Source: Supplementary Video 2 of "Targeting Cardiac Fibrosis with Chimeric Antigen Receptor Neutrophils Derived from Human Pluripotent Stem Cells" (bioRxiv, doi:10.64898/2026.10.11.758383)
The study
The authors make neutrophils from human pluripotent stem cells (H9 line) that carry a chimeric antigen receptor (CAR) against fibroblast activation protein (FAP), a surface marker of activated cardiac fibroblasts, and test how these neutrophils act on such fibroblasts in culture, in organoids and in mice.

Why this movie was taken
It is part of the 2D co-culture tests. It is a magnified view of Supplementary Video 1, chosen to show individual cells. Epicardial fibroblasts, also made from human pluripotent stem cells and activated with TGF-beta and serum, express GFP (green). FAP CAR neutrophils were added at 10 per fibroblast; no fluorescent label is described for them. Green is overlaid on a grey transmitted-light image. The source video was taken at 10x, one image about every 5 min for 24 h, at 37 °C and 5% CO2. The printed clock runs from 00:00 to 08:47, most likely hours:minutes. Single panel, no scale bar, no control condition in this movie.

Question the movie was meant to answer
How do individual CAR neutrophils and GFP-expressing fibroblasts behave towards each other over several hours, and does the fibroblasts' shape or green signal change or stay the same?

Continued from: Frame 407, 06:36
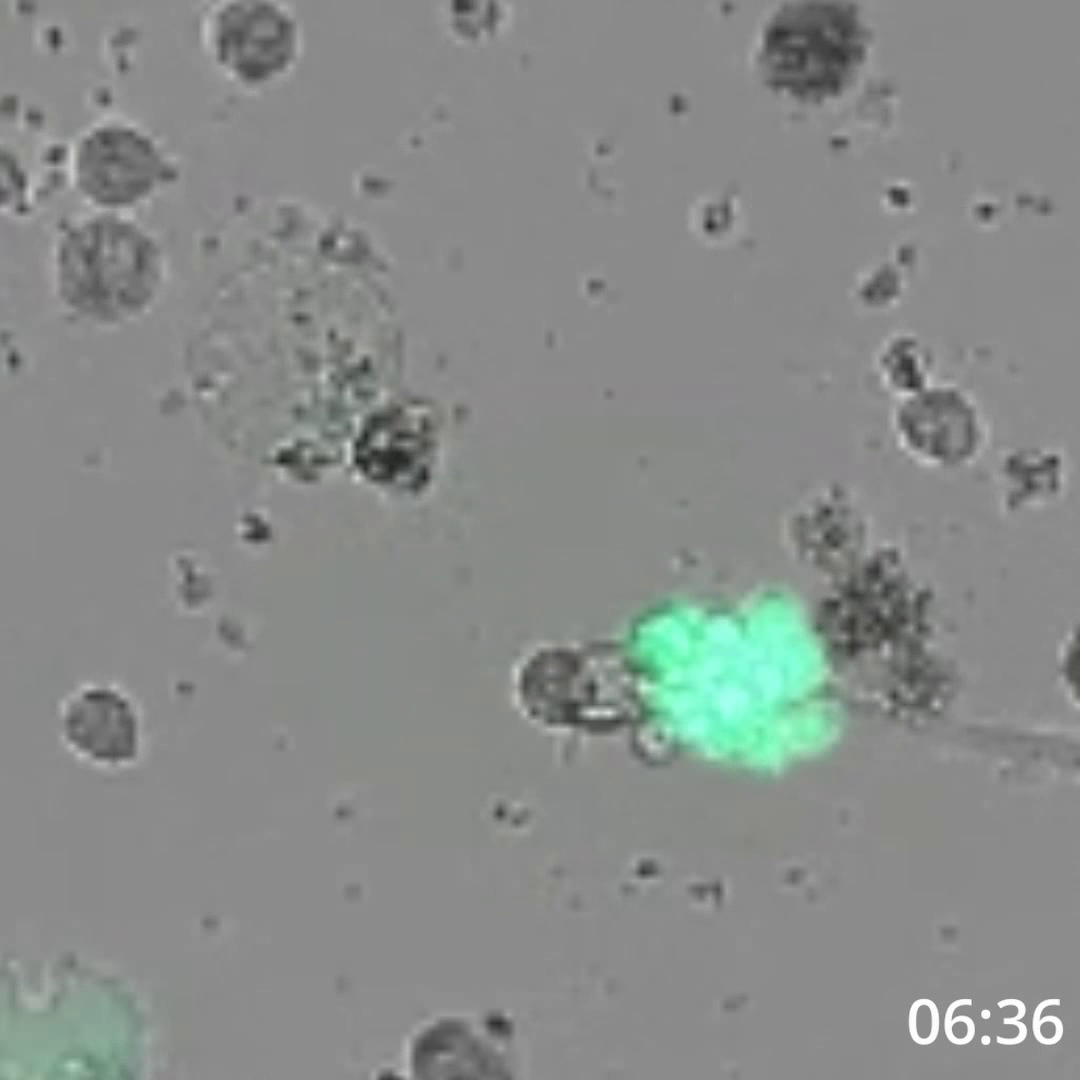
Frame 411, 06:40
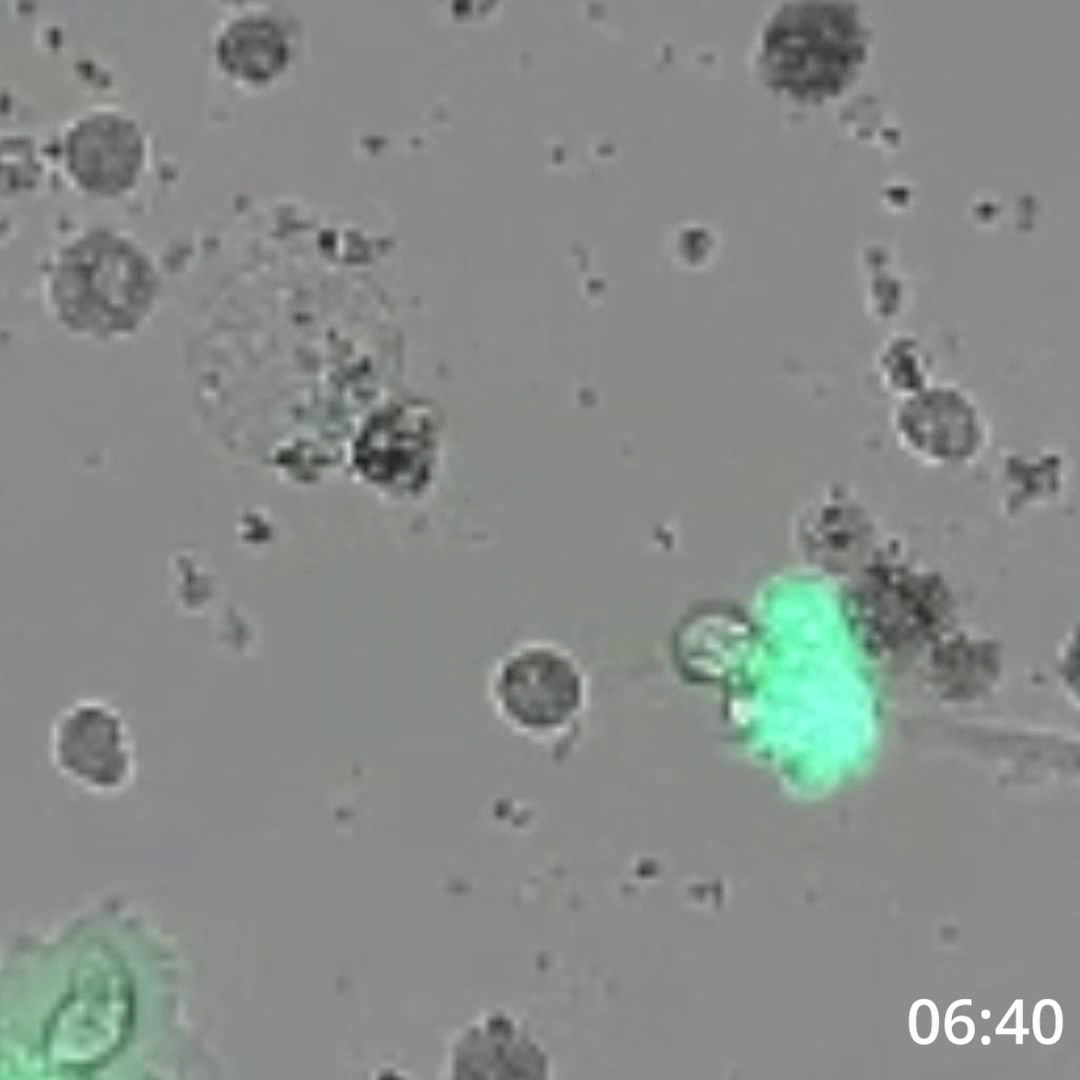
The dying fibroblast is still contracting toward its rear anchor, and the blebbing body behaves as a motile, cohesive mass. By 06:40 it has recoiled a further third or so of its own width toward the rear strand and become narrower, with its lobes less distinct as they pack together or remodel. Residual actomyosin contraction, with the front no longer held, probably drives this. GFP stays bright, so the membranes remain largely sealed and this is still apoptosis-like blebbing, not lysis.

The move separates two kinds of contact. The clear cell is pulled along again and stays against the blebs, whereas its darker partner is left behind as a smooth, round cell on the dish. Neither gains visible GFP.

The fibroblast at the edge of view spreads farther in, with a spiky, filopodia-like margin and an oval within its GFP, either its nucleus or an overlying cell. It is thus probably alive, while the lysed ghost remains uncleared.

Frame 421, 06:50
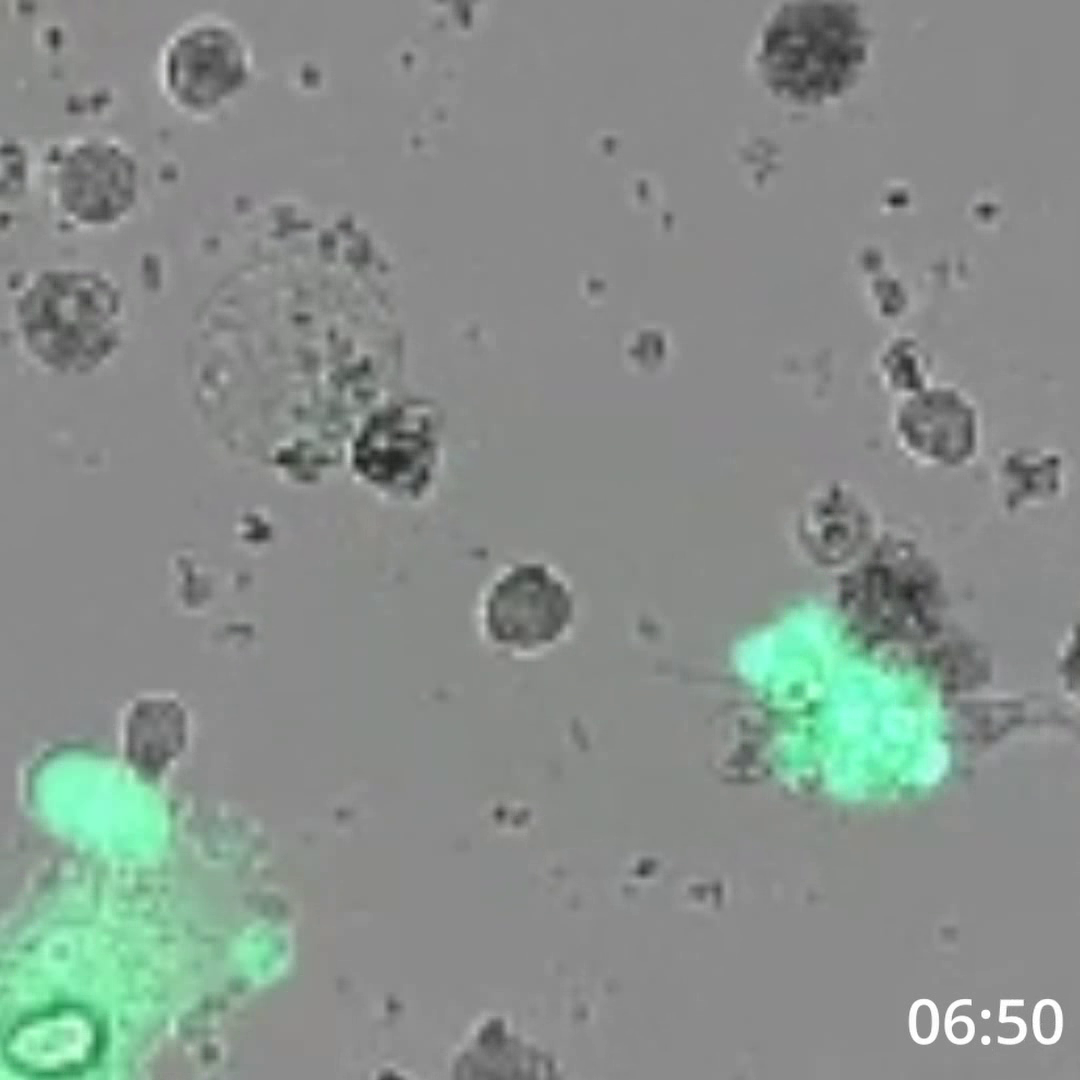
The dying fibroblast is subdividing into smaller blebs as it recoils further toward its rear anchor, as in the first death. By 06:45 the mass has tilted and moved rearward, leaving a thin strand in front, probably a retraction fibre; by 06:50 it is many rounded beads, still bright with GFP, so most appear sealed. The clear attached cell becomes a faint ring at 06:45 and a granular patch by 06:50, so after more than six hours on this fibroblast it has probably lost its own membrane integrity, without visible uptake. Its former dark partner buds a lobe at 06:45 and rounds up again by 06:50, so that one still looks alive.

The fibroblast at the edge of view now looks less secure than I suggested. A bright, thick lobe appears by 06:45, and by 06:50 there is a smooth, GFP-filled oval at its margin, a smaller bulge and a granular sheet. This could be early membrane ballooning, rapid protrusion or another GFP-positive cell on top. A small probable neutrophil buds a lobe, then tapers onto the oval by 06:50. Since the bright lobe came before this visible contact, that contact cannot have started it.

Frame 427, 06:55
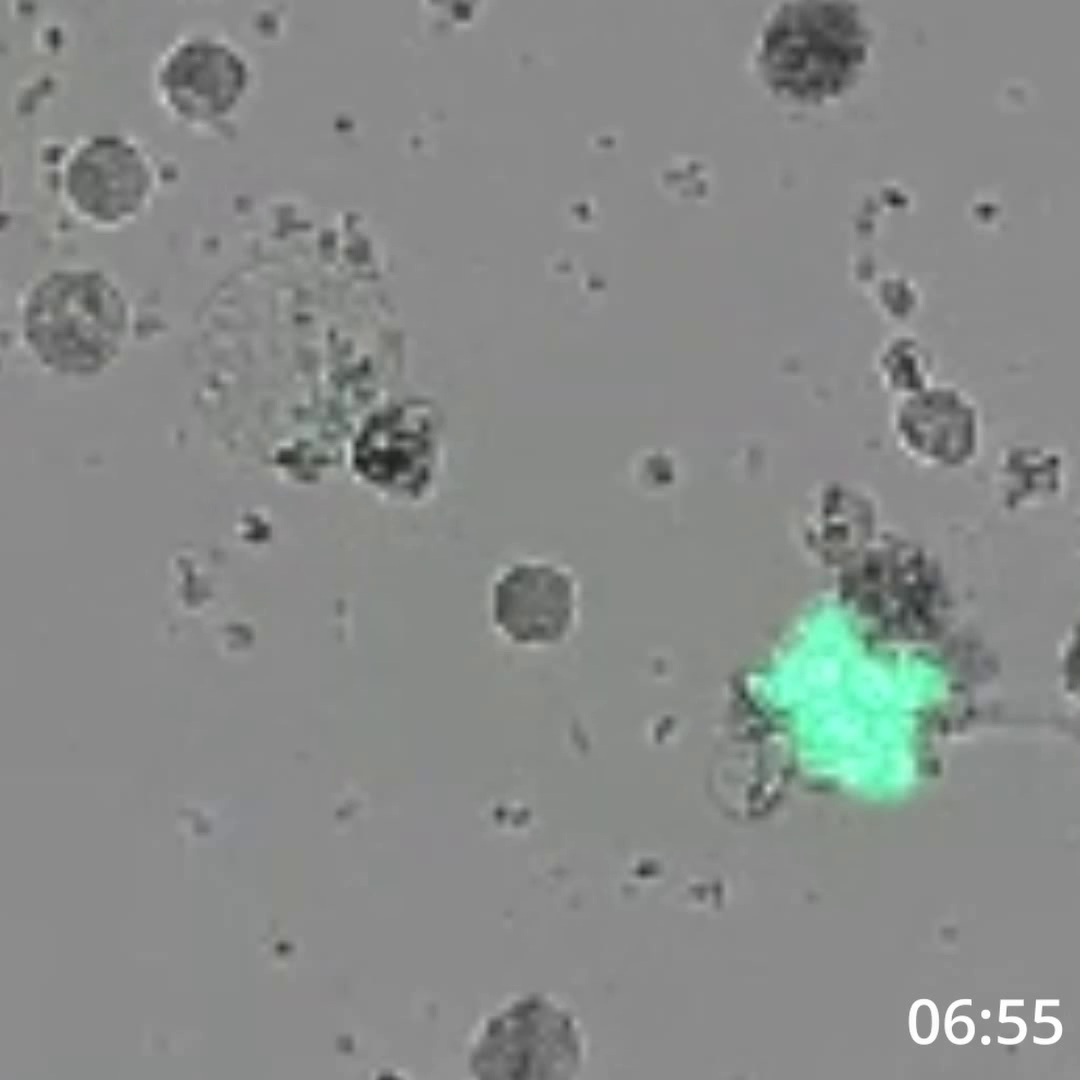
The fibroblast at the edge of view has vanished in one imaging step, together with the probable neutrophil on its oval lobe. Lysis fits poorly, because the first fibroblast left a ghost and residue, whereas here the dish is almost bare. The cells more likely detached and drifted off as one mass, although sudden retraction out of view is possible. I may therefore have misread its entry as spreading: a poorly anchored, perhaps already dying, cell or clump could have drifted in. Its fate is unknown, and this is not evidence of killing.

The dying fibroblast packs its beads into a tighter, star-shaped cluster. Its front retraction fibre is gone, while a thin rear strand persists, so residual contraction and lost adhesion probably continue. Bright GFP indicates that most membranes remain sealed. Where the clear attached cell had become granular, a pale, GFP-negative balloon now sits, perhaps that failing cell swelling, with no visible uptake. The lysed ghost remains uncleared.

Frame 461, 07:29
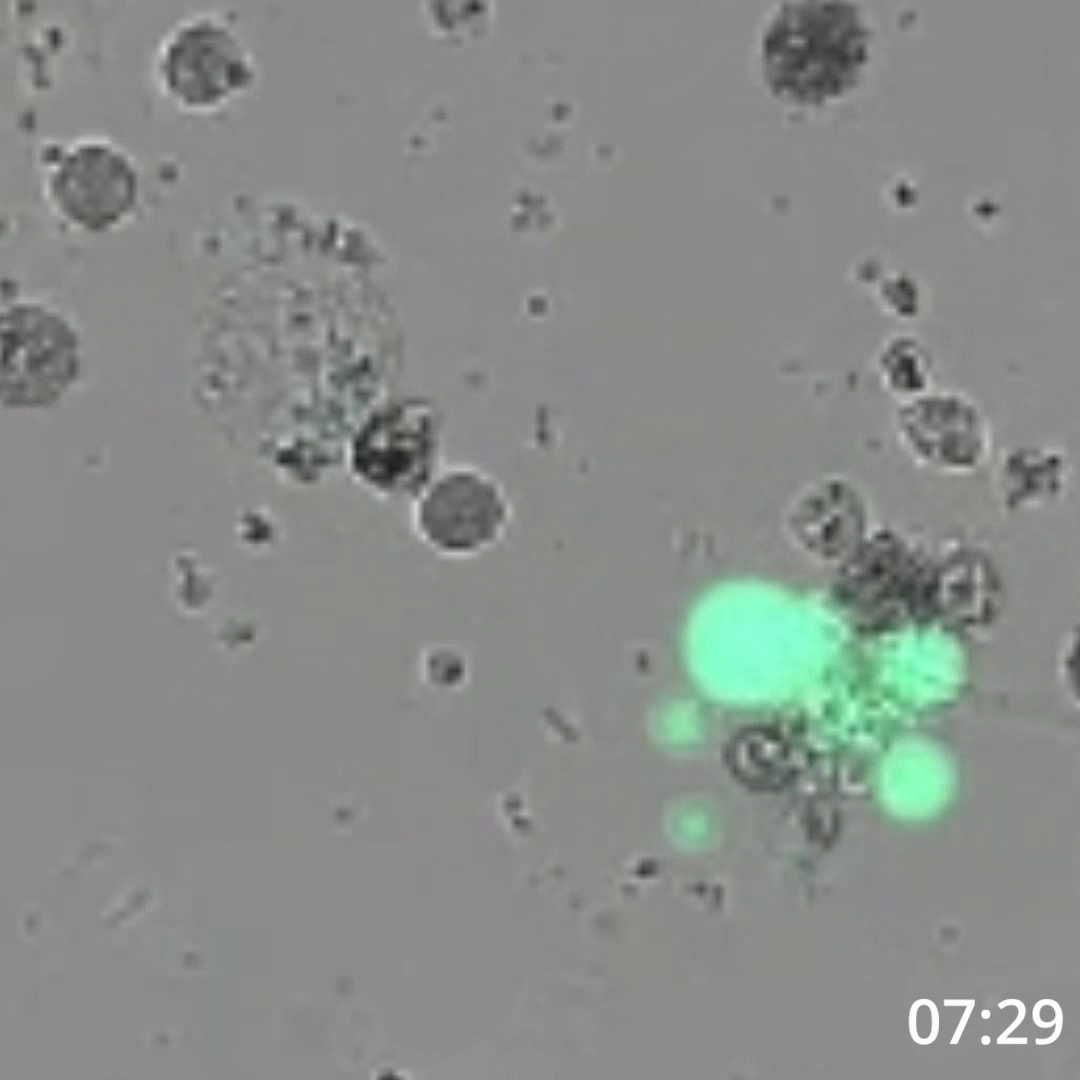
The second dying fibroblast moves from contractile blebbing to ballooning and shedding of fragments. By 07:02 a few lobes outgrow the rest. One keeps enlarging into a smooth, GFP-filled sphere by 07:29, while two smaller ones round up beside it and the centre thins to a granular, dimmer residue. Water entry through failing ion pumps, weakened cortical actin and cytoplasm flowing or blebs fusing into the balloons could together explain this. The balloons hold GFP, so they remain sealed, although the cell is no longer one compact body. Unlike the first fibroblast, which packed into a single ball, this one also releases small GFP-positive vesicles from 07:07, some of which then leave or fade.

Granular cells stay against the remains, and the clear balloon gives way to ragged material and dark, ring-like cells, with no clear GFP uptake. The smooth former partner moves about a cell diameter by 07:23 and reaches the dark cell beside the uncleared ghost, but its roundness makes drift as likely as recruitment.

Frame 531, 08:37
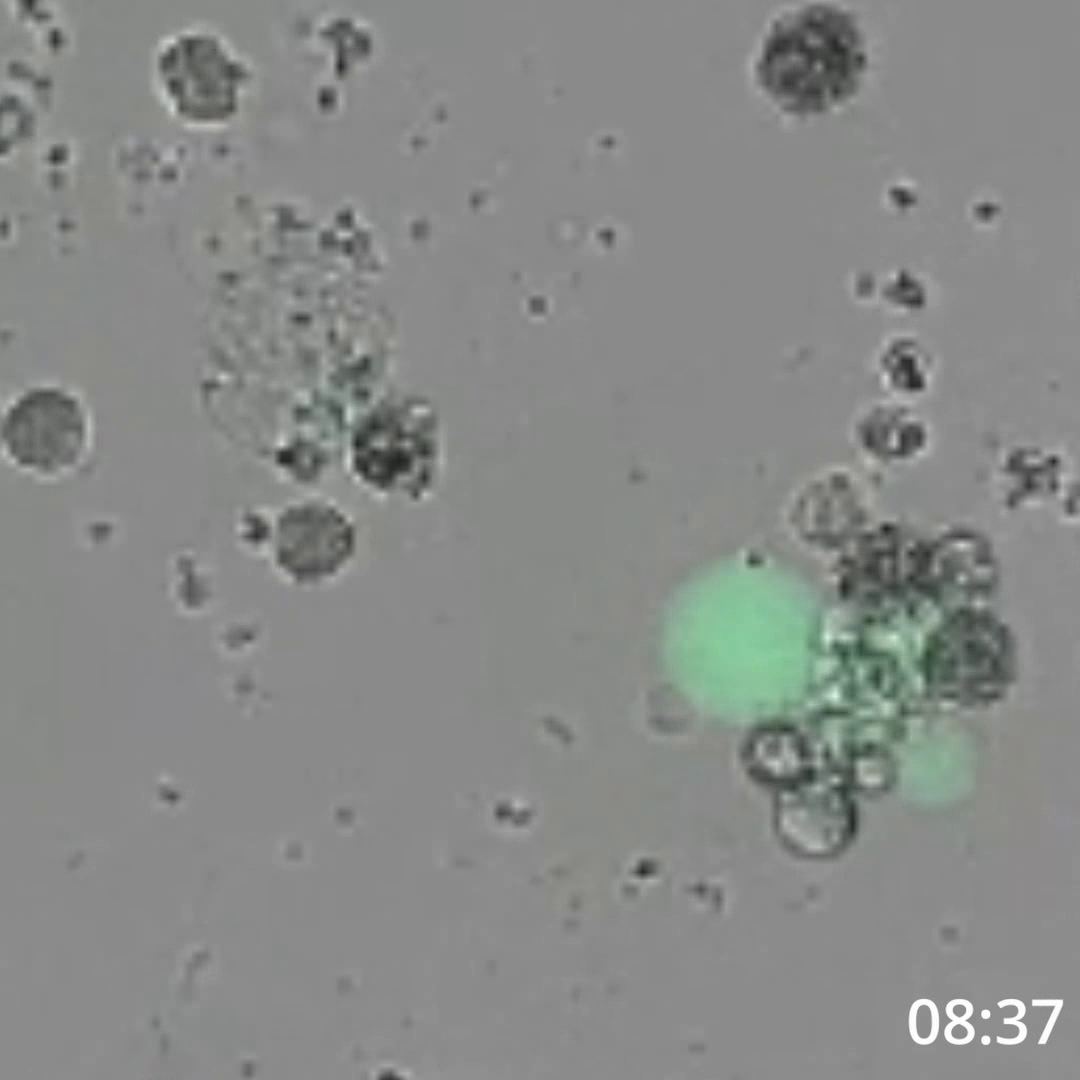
The second dead fibroblast is now leaking its GFP, entering secondary necrosis more gradually than the first. Its smallest vesicles fade from view by 08:03. The lower balloon dims from 07:50 with little growth, to about a third by 08:37, so dilution alone cannot explain its loss. The largest balloon does most of its swelling before 07:50, while still fully bright; after 08:03 it dims by about 40% although its radius grows only about 5%, so it too is mainly leaking. Smaller bodies fading first fits slow leakage through permeable membranes, because they have more surface per volume; bleaching may contribute. The rear strand disappears by 08:03.

A dark, granular cell, possibly a neutrophil, reaches the remains by 08:15 and stays. The adjoining balloon was already granular and dimming, so this cell did not start its breakdown, and it gains no clear GFP. Below, granular cells give way to clear balloons by 08:37, probably failing neutrophils.

The smooth former partner, if followed correctly, circles the dark cell beside the ghost and briefly tapers at 08:26, making active crawling likelier than I suggested. The unlabelled cell that blebbed and rounded earlier shrinks to a small dark remnant by 08:25, so it has died. The ghost remains uncleared.

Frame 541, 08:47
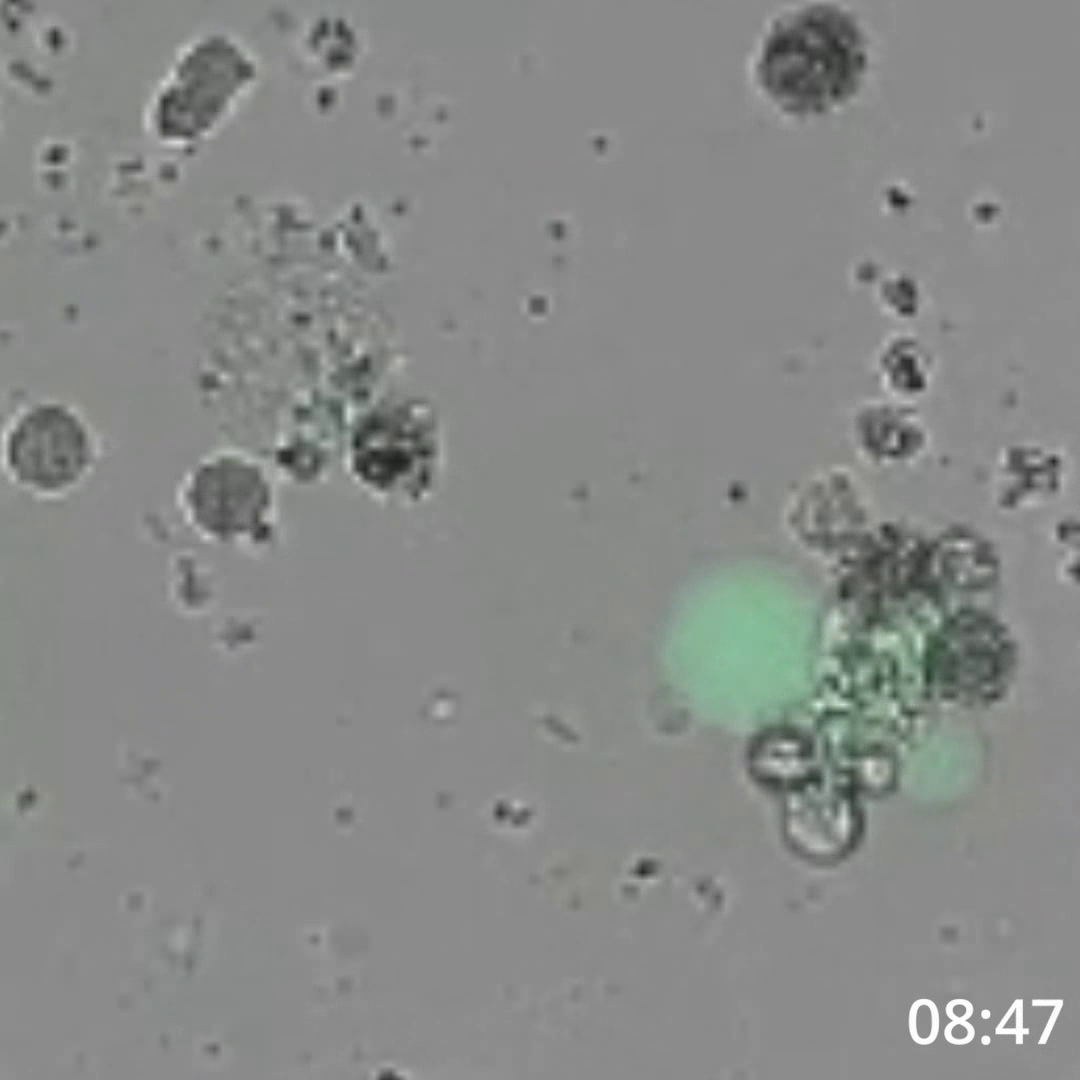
The second dead fibroblast is still steadily losing its GFP rather than bursting. Its largest balloon dims by about a quarter in these ten minutes with hardly any growth, and the smaller one becomes fainter, as expected if protein leaks through permeable membranes rather than being diluted. The dark granular cell stays against the remains, and the clear cells below shift only slightly. None visibly gains GFP.

Some unlabelled cells, probably neutrophils, remain active. The smooth former partner moves about one cell diameter along the first fibroblast's ghost by 08:42, then stops. A small particle beside it hardly moves, which favours crawling over drift. Another round cell becomes elongated and two-lobed at 08:47, probably by polarising, though two overlapping cells are possible. The ghost is still uncleared.

Overall, two contacted fibroblasts rounded up, blebbed and later lost GFP, one early and one after more than six hours. This is compatible with neutrophil-induced killing, but without controls it cannot establish CAR dependence.

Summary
Fibroblasts stay spread by balancing actomyosin pull against adhesion, and their retained GFP shows that the membrane is intact. The small unlabelled cells around them, mostly probable neutrophils, should attack through CAR binding to FAP, although the movie cannot show that binding. At 00:00 round cells already touch both GFP-positive fibroblasts. The dimmer one detaches and blebs between two images, 01:01 and 01:02, then packs into a sealed, bright body by 02:51. It swells from 03:31 and loses most of its GFP between 03:46 and 04:06, leaving a ghost: probably apoptosis followed by secondary necrosis. The brighter one crawls, retracts and respreads with three attached cells, two of them there from the first image, until 06:34, then collapses into blebs by 06:35. It recoils toward its rear anchor, balloons by 07:29, and leaks GFP from 07:50 while residue and pale balloons persist at 08:47. An unlabelled, spindle-shaped cell also blebs at 05:29 and ends as a small remnant. A third fibroblast leaves view by 03:39, and GFP-positive material at the edge vanishes by 06:55; both fates are unknown. Some unlabelled cells crawl, while others balloon or break up.

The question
The movie answers partly. It shows that unlabelled cells make mobile contacts, some transient and some lasting more than six hours, and that both fully followed fibroblasts change from spread to rounded and blebbing (01:01–01:13 and 06:34–06:50). GFP first concentrates as the cells contract, without a rise in its total in the first cell, then falls over about 20 min in one (03:46–04:06) and about an hour in the other (07:50–08:47). Contact does not kill at once: frames through 06:34 show a contacted fibroblast still attached and GFP-positive. No clear engulfment appears. Two deaths beside probable neutrophils are compatible with killing. In the wider field of Supplementary Video 1, bright GFP-positive objects fall from about 145 to 28 by 21:39, but many are already rounded at the start and that movie has no control either. Without CAR-negative neutrophils, fibroblasts alone or a neutrophil label, neither cause nor CAR dependence is established.

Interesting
First, both fibroblasts carried attached cells from the first image, yet one died after about one hour and the other after more than six, each collapsing within one imaging step. Damage may accumulate to a threshold, or FAP levels may differ. Confidence in the timing is high, in the cause low. Imaging FAP, contact time and a caspase-3 reporter in many cells, with CAR-negative controls, would test this.

Second, the corpses lost GFP differently: the single ball halved in about 10 min, whereas the largest balloon took about 40 min to halve with little further swelling, and the smallest bodies faded first. Caspase-cleaved gasdermin E might permeabilise the membrane [PMC5216131], but secondary necrosis can occur without it [PMC12697764], and ion pumps might simply fail. Confidence is moderate for leakage, low for mechanism. Membrane-impermeant DNA dye and gasdermin E knockout would help.

Third, the attached cells seem to fare badly too. The one on the first fibroblast from the start turned dark and granular as its target collapsed and then stayed beside the uncleared ghost for almost five hours; the longest-attached cell on the second broke up within about 15 min of that fibroblast's collapse. Killing may exhaust neutrophils, or they may be short-lived anyway, leaving no clearance. Confidence is high for persistence, low for the explanation. Labelled neutrophils with viability and phagosome-pH dyes, with or without added macrophages, could test it.

